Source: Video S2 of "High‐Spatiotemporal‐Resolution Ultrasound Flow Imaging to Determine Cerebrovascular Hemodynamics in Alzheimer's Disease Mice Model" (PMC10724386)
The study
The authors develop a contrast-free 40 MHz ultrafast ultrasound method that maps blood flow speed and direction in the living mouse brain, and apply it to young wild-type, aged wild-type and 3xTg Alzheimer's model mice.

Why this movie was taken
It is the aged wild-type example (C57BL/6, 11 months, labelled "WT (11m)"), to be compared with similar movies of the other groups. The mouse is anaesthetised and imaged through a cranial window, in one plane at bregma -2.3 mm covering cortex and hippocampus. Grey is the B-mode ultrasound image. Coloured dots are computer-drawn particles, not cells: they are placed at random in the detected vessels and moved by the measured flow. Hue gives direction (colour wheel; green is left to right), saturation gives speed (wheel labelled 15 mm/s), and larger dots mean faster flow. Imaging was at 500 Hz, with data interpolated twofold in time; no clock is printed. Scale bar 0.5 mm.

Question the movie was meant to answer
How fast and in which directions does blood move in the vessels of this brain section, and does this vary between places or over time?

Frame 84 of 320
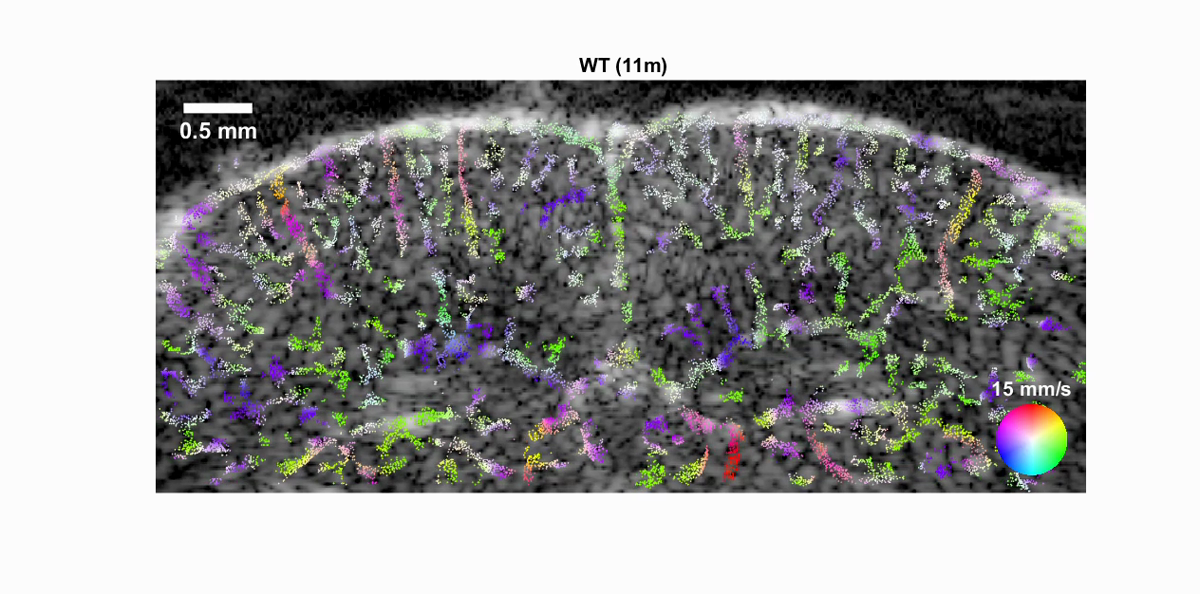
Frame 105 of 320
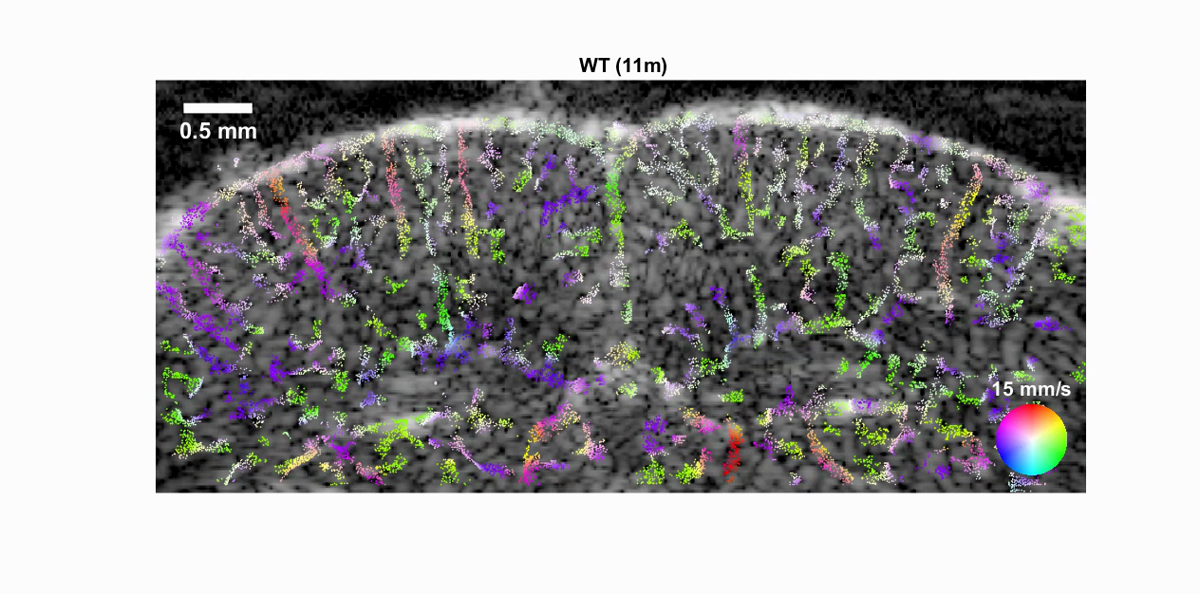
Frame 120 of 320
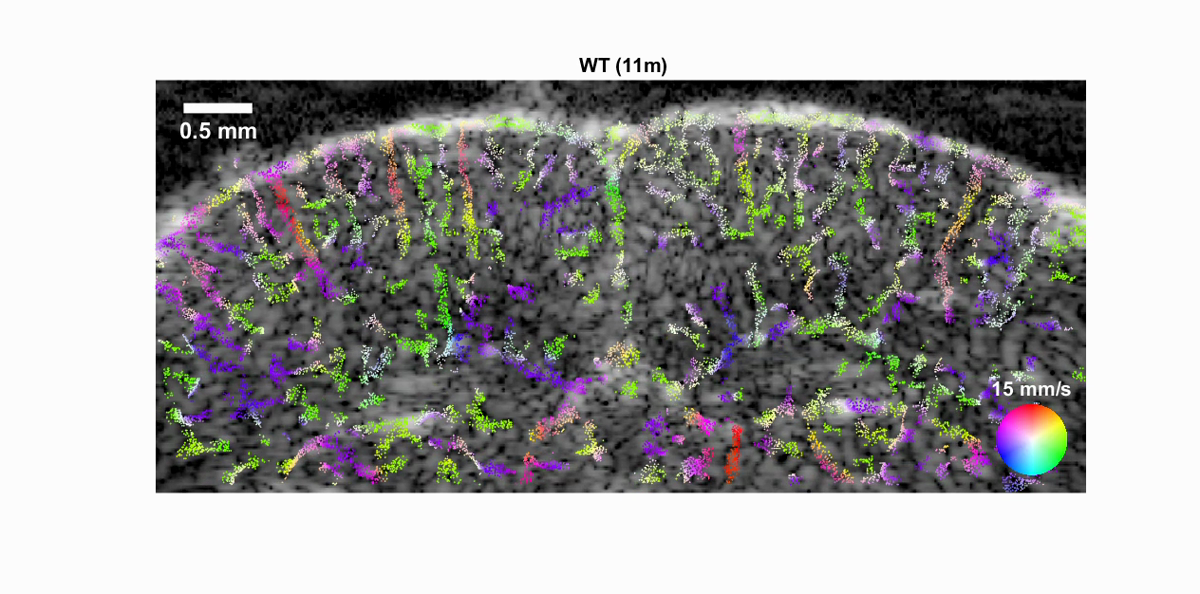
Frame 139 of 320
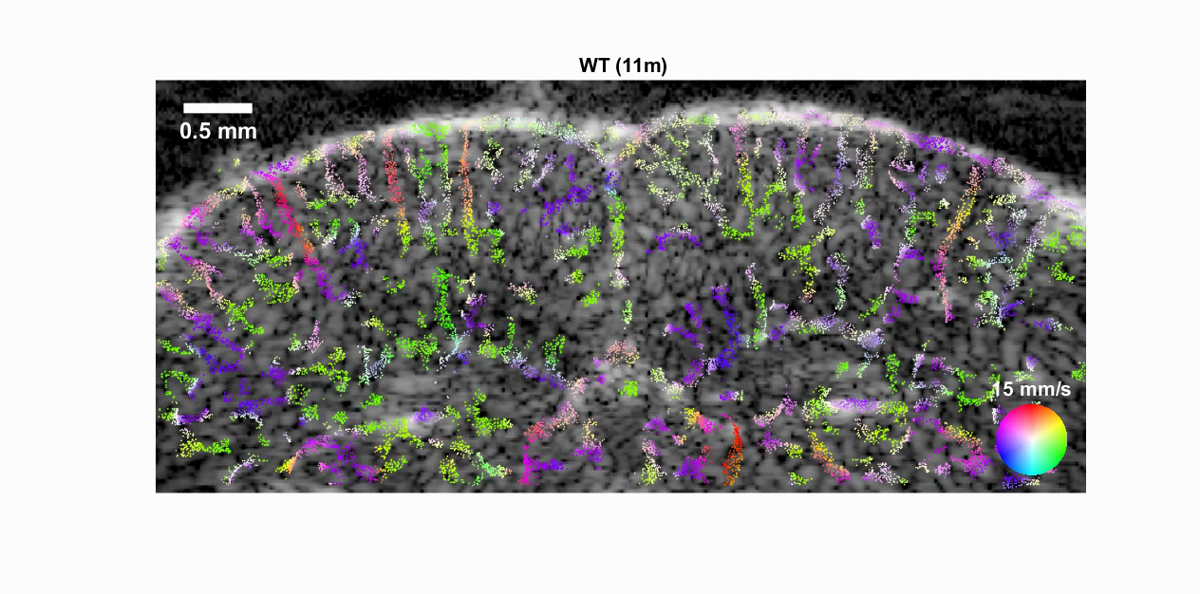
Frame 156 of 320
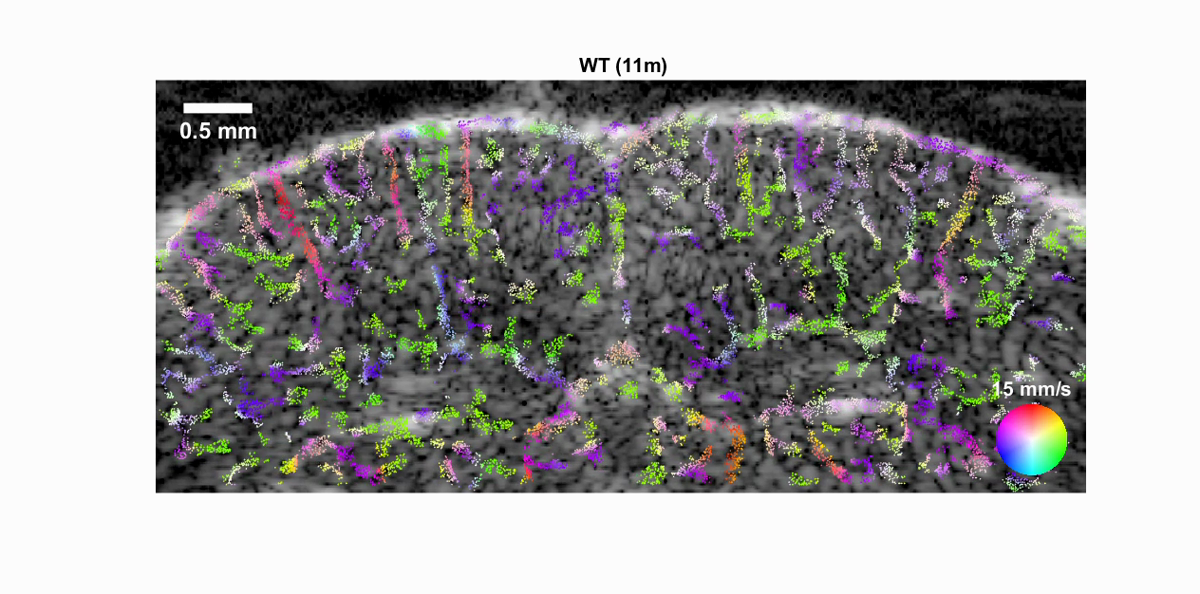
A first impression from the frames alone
One shared rise and fall of ascending flow, without a second equal cycle. Seen: ascending vessels in both hemispheres gain upward flow between about frames 70 and 120, hold it, and lose part of it by about frame 200. The new level stays above the starting one. Measured in the notes: the upward component roughly doubles and ends at about 3.0 and 3.7 mm/s. Inference: at the companion movies' 1.25 ms per frame, the fast phase lasts about 100 ms, which fits one heartbeat. A regular heart should then have given another rise before frame 320. The late cortical speed gain is mainly sideways, so it does not fill that gap. A missed or slow beat, a breath, or a processing transient remain open. The event rests on the trustworthy component and is shared by both sides, so it is the best candidate for a real haemodynamic change.

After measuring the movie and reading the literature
Shared flow rise: possibly filter start-up plus heartbeat
Blood speed in this mouse brain movie rises and partly falls in both hemispheres together, but all three whole-brain movies start slow and deeper vessels on average rise a second time, so a filter start-up effect plus an ordinary heartbeat is a likelier reading than a missing beat, although neither cause could be tested directly.

First, what is missing: the decisive tests (raw data reprocessed with shifted windows, ECG, respiration) could not be run. The time course is seen; its cause is not tested.

The coloured particles encode measured velocity and the wheel reads back linearly. I decoded the beam-axis component in 47 vessel segments of this section and in 79 and 25 segments of the young wild-type and 3xTg movies.

The rise is real in the pixels. All 15 cortical and 21 deep ascending vessels, and 7 of 8 descending ones, are faster at frames 140-170 than at 40-60. Pooled cortical ascending flow goes from 1.4 to about 5.2 mm/s on the left and from 1.9 to 4.4 on the right, then to about 3.7 near frame 200. The sides move together (detrended r 0.77). Sizes depend on pixel selection, and in the left oblique vessel the fall vanishes when only saturated pixels are kept. The event is not specific to ascending flow.

The absence of a second equal cycle holds in cortex, where only 4 of 15 vessels rise again, but not below it, where 16 of 21 do, to a mean level not distinguishable from the first peak. A missed beat is therefore not needed, though not excluded.

All three whole-brain movies open slow: about 46 of 47, 78 of 79 and 23 of 25 vessels start below their own later median. The authors applied a fifth-order high-pass filter to a 0.4 s record. In my simulation a forward-only filter makes steady blood read near zero for up to about 100-150 ms under strong tissue echo. That suits the 100 ms half-rise. Much speaks against relying on it: zero-phase filtering hardly does this; the paper does not state the implementation; its own venule trace from this section starts near the mean; ascending and descending vessels start unequally low; the half-rise differs between movies (80, 47 and 28 frames); and the link with tissue brightness is clear in only one of three. I give start-up plus heartbeat about 50%.

The fall and the later hump need pulsation or breathing. The paper already plots repeated pulsatile humps for single vessels here (Fig 5f), and cortical venules of anaesthetised mice are known to pulse with the heart (PMC9191662). Breathing cannot be excluded in 0.4 s, although tissue displacement is tiny.

Absolute speeds are uncertain, since decoded upward values of 8-9 mm/s exceed the simple aliasing limit of 4.8. If start-up is real, a maximum-minus-minimum pulsatility index over the whole record could include it; I did not test the published indices.

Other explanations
1. A real heartbeat with an unequal next beat, no start-up effect (about 28%). For: both sides and both vessel classes together; Fig 5f shows repeated humps from a normal start. Against: 3 of 3 movies start low; the 2-4-fold rise does not recur in cortex.
2. Missed or slow beat (about 3%). Against: 16 of 21 deep vessels rise again at 255-290. Not excluded, because 0.4 s holds too few beats.
3. Breath or slow pressure change (about 10%). Not excludable in 0.4 s. Direct tissue motion is unlikely in S2 (under 0.1 px), while the same measure does find 0.4 px drift in S3.
4. Display or codec effect (about 5%). Particle density falls over the first 25-30 frames but is flat by the rise; no step at 119-121. Against me: the left oblique fall disappears with saturated pixels only.
About 4% is left for causes not considered.
Caution: lag-1 Doppler at 500 Hz and 40 MHz should alias above 4.8 mm/s axially (calculation from Eq. 8; simulated 6 mm/s reads -3.6), yet decoded upward speeds reach 8-9 mm/s. I found no explanation in the passages read, so absolute speeds are uncertain.

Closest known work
Nearest, opened: PMC10724386 (source): same section, repeated pulsatile humps in one venule and one arteriole. Left as unreported there: the shared time course across both hemispheres and the low start in 3 of 3 movies. 
PMC9191662 (opened by passages): 1 kHz two-photon imaging in mouse cortex; flow in 14 of 14 vessels from four mice varied rapidly, often pulsing with the heart, strongly in both arterioles and venules under anaesthesia. Same: pulsatile cortical venules in anaesthetised mice. Differs: optical, with heart-rate harmonics resolved. It cites Santisakultarm 2012 (PMC3330793, not opened) for cardiac and respiratory dependence. 
PMC9714680, PMC10007061, PMC6193022: abstract openings only; penetrating vessels in rat spreading depolarisation, and clutter filtering; no start-up result seen there. Nothing new in biology is claimed.

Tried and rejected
Bulk tissue motion from the B-mode layer: too small in S2. Codec or splice step at 119-121: no step in decoded speed. A common additive upward offset: disfavoured, because 7 of 8 descending vessels become more downward; the right descending pixels are, however, back to weaker flow by 150-180. Spectra: ascending means peak near 5 Hz in all three movies, but the short detrended record cannot identify a heart rate. Reproducing Fig 5f: hump timing roughly matches, starting level does not; the movie at the red cross gives almost no vertical flow (mean 0.1 mm/s) where Fig 5f plots -4.1, so either my placement is off or the plotted quantity differs. Rise time against vessel speed: rho -0.06.

